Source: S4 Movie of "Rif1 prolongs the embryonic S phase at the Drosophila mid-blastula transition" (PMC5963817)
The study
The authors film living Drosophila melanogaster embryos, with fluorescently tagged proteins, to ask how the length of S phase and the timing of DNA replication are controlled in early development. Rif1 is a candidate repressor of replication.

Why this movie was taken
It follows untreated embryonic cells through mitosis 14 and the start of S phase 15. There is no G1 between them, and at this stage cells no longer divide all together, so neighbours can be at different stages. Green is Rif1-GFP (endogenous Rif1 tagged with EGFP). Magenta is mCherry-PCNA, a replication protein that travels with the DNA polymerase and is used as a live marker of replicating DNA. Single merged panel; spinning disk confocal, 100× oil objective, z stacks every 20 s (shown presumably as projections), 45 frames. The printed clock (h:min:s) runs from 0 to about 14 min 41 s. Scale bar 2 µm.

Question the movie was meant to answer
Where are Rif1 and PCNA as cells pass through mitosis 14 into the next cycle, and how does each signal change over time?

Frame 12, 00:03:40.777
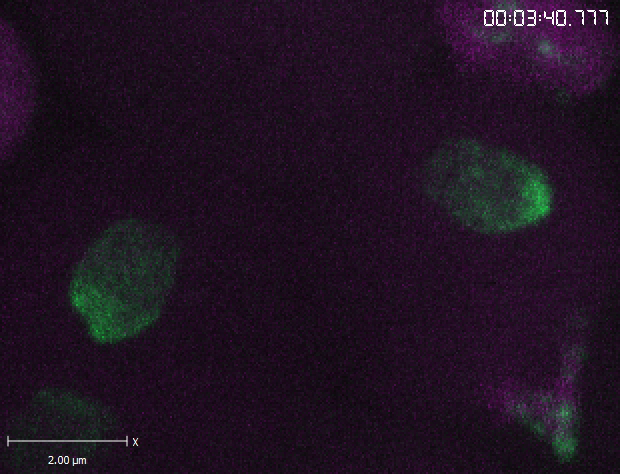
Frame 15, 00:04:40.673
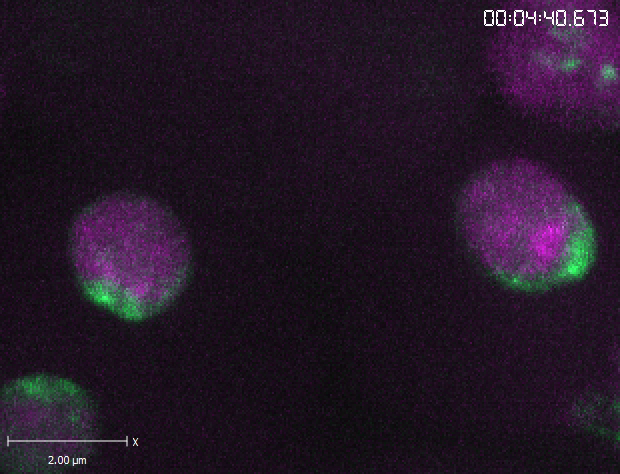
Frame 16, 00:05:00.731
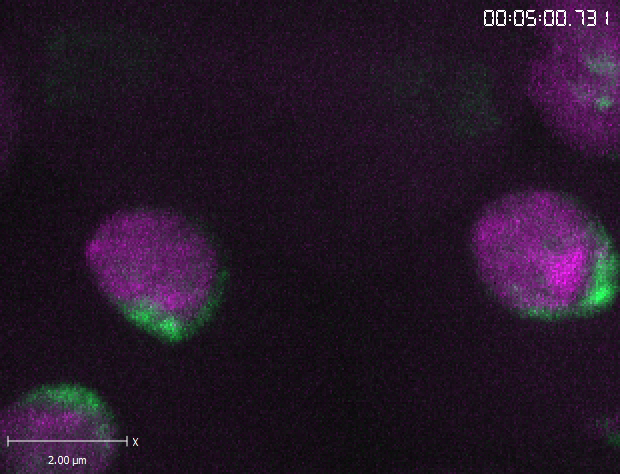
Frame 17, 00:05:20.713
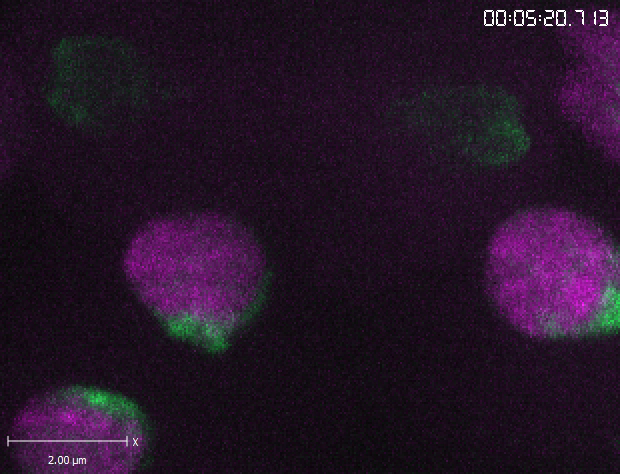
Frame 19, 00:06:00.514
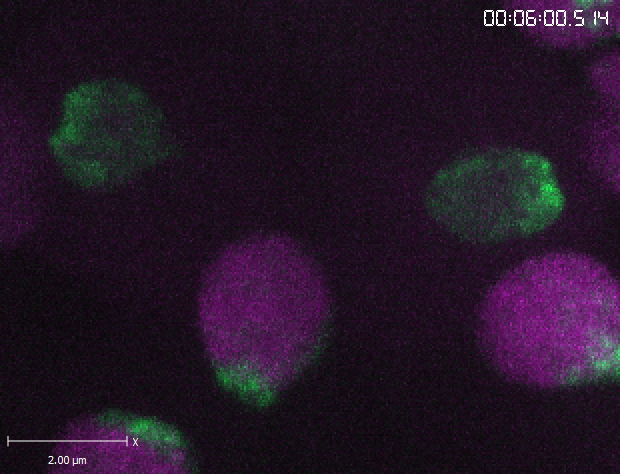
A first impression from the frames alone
Sister nuclei draw back together on a similar schedule after each division, while the neighbouring younger pair stays apart. In the frames, both pairs start about 6 µm apart when Rif1 returns. My rough estimates from the contact sheets put each pair near 5 µm about 200 s after Rif1 is first visible (frame 19 for pair one, frame 26 for pair two). They are near 3.5-3.7 µm about 60 s later (frames 22 and 28). Between frames 19 and 22, pair one closes by more than 1 µm, while the younger pair beside it, with a roughly parallel axis, hardly changes. Uniform tissue compression predicts that both would close together. The notes blamed much of the approach on tissue deformation; the repeat points instead to a step timed from each cell's own mitotic exit. Probable causes are collapse of the midzone microtubules, nuclear recentring, or respreading of the daughter cells.

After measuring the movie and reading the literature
Sister nuclei draw together minutes after dividing
In fly embryos, after the first division that fully cuts the cell in two, most of the sister nuclei that could be followed stayed far apart for about two minutes and then moved a third to a half or more of the way back towards each other, each pair at its own time.

No depth, membrane or microtubule record exists here, so the cause is untested; what follows is movement in projection.

When a cell of the early fly embryo first divides as a complete cell, its new nuclei are carried to opposite ends. The first reader proposed that they then draw back together on a schedule set by each division. The measurement supports the movement and, more weakly, the schedule.

In S4, two of two measurable pairs behave alike. Pair 1 stays at 381-398 px from frame 11 to 16 and falls to 222 px by frame 22. Pair 2, which regains Rif1 seven frames later, stays at 384-397 px from frame 18 to 22 and reaches 258 px by frame 27, lower still once it is clipped. Shifted by seven frames the curves nearly coincide: about two minutes of hold, then about two of approach. While pair 1 loses 76 px, pair 2 loses 13 px, which uniform compression cannot do. A gap opens behind one approaching nucleus.

S1, another embryo with a histone marker and 90 s steps, gives four closings in five candidate pairs. Each begins at the second step after telophase, though the pairs divide at different times. Pair A falls from 171 to 69 px. While A halves and B loses a third (frames 102-104), their midpoints stay 261 to 255 px apart, so local tissue shrinkage does not explain those two.

Against this, the fifth candidate widens, though it may not be a sister pair. The S1 tissue also converges later (A-D midpoints lose 36%), so part of the closing of D and E is tissue flow, and two S1 pairs lie at the frame edge. In S4 the left nuclei sink out of the imaged depth, so tilt probably contributes.

In the syncytial division of S2, two of two pairs shrink only 7-10%. That division differs in cycle and spacing as well as cytokinesis, so no requirement for cytokinesis is shown. Nuclear recentring in the re-expanding daughters is the natural cause, by inference. Printed scale bars may be nearly twofold too small; percentages and times stand.

The paper does not discuss the movement in the passages found. Fig 3B follows one pair and stops while it is still well apart; S2 Fig shows one nucleus at two times. The nearest papers opened treat outward anaphase movement (PMC3080273) and centrosomes moving to the bridge (PMC8933627). What remains new is a time course for a familiar kind of post-mitotic behaviour. The decisive test is three-dimensional tracking with membranes and microtubules marked.

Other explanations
1. Tilt of the sister axis into depth: about 15% as main cause, likely a contributor. For: projections; left nuclei of both S4 pairs leave the stack. Against: 389 to 298 px and 384 to 258 px are lost while both profiles are near full size; S1 pair A would need about 66 degrees (69/171) yet both nuclei stay visible side by side. Not excluded without z data.
2. Tissue strain: about 12% as main cause, a measured contributor late in S1 (D, E). For: A-D and A-E midpoints converge 36% and 18%; both S4 pairs close in the same region. Against: S4 pair 2 flat while pair 1 closes; A-B midpoints steady (2%) while A halves and B loses 31%.
3. Segmentation or edge artefact: under 3%. Visible by eye; pair 1 methods agree within 7 px.
4. Small recoil shared with syncytial mitoses: 7-10% there, too small alone.

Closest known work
Nearest opened: PMC3080273 (passages): anaphase B in Drosophila syncytial embryos and S2 cells. Same organism and the outward movement that precedes; no inward return found in the passages read. PMC8933627 (passages): zebrafish and human cells, centrosomes move towards the cytokinetic bridge before abscission. Same stage and direction; centrosomes, not sister nuclear distance. PMC7342018 opened, no text matched my terms. PMC5702049 by abstract only: sister separation after cytokinesis in gut organoids. General knowledge, not verified here: nuclear recentring and daughter respreading after division are familiar in other cells. What is left as new is only the measured time course in Drosophila mitosis 14. Ten title/abstract searches of open papers cannot rule out an earlier report.

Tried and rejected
S1 automatic refinement gave the same trend for A (182,179,143,107,96,86,81), B (167,165,129), E (160,164,118), but pair D was pulled by the burned-in scale bar (239 at f105), so hand positions are used. Interphase flank tracks in S1 are too noisy for a firm control (N2-N4 185,135,175,187,182,167 px; seed shifts up to 48 px; f102 N2 probably mis-seeded); I rely on pair midpoints instead. Automatic sister pairing in S2 failed and was replaced by seeded tracking. S3 sisters cannot be matched at 2-min steps. Uniform compression rejected.

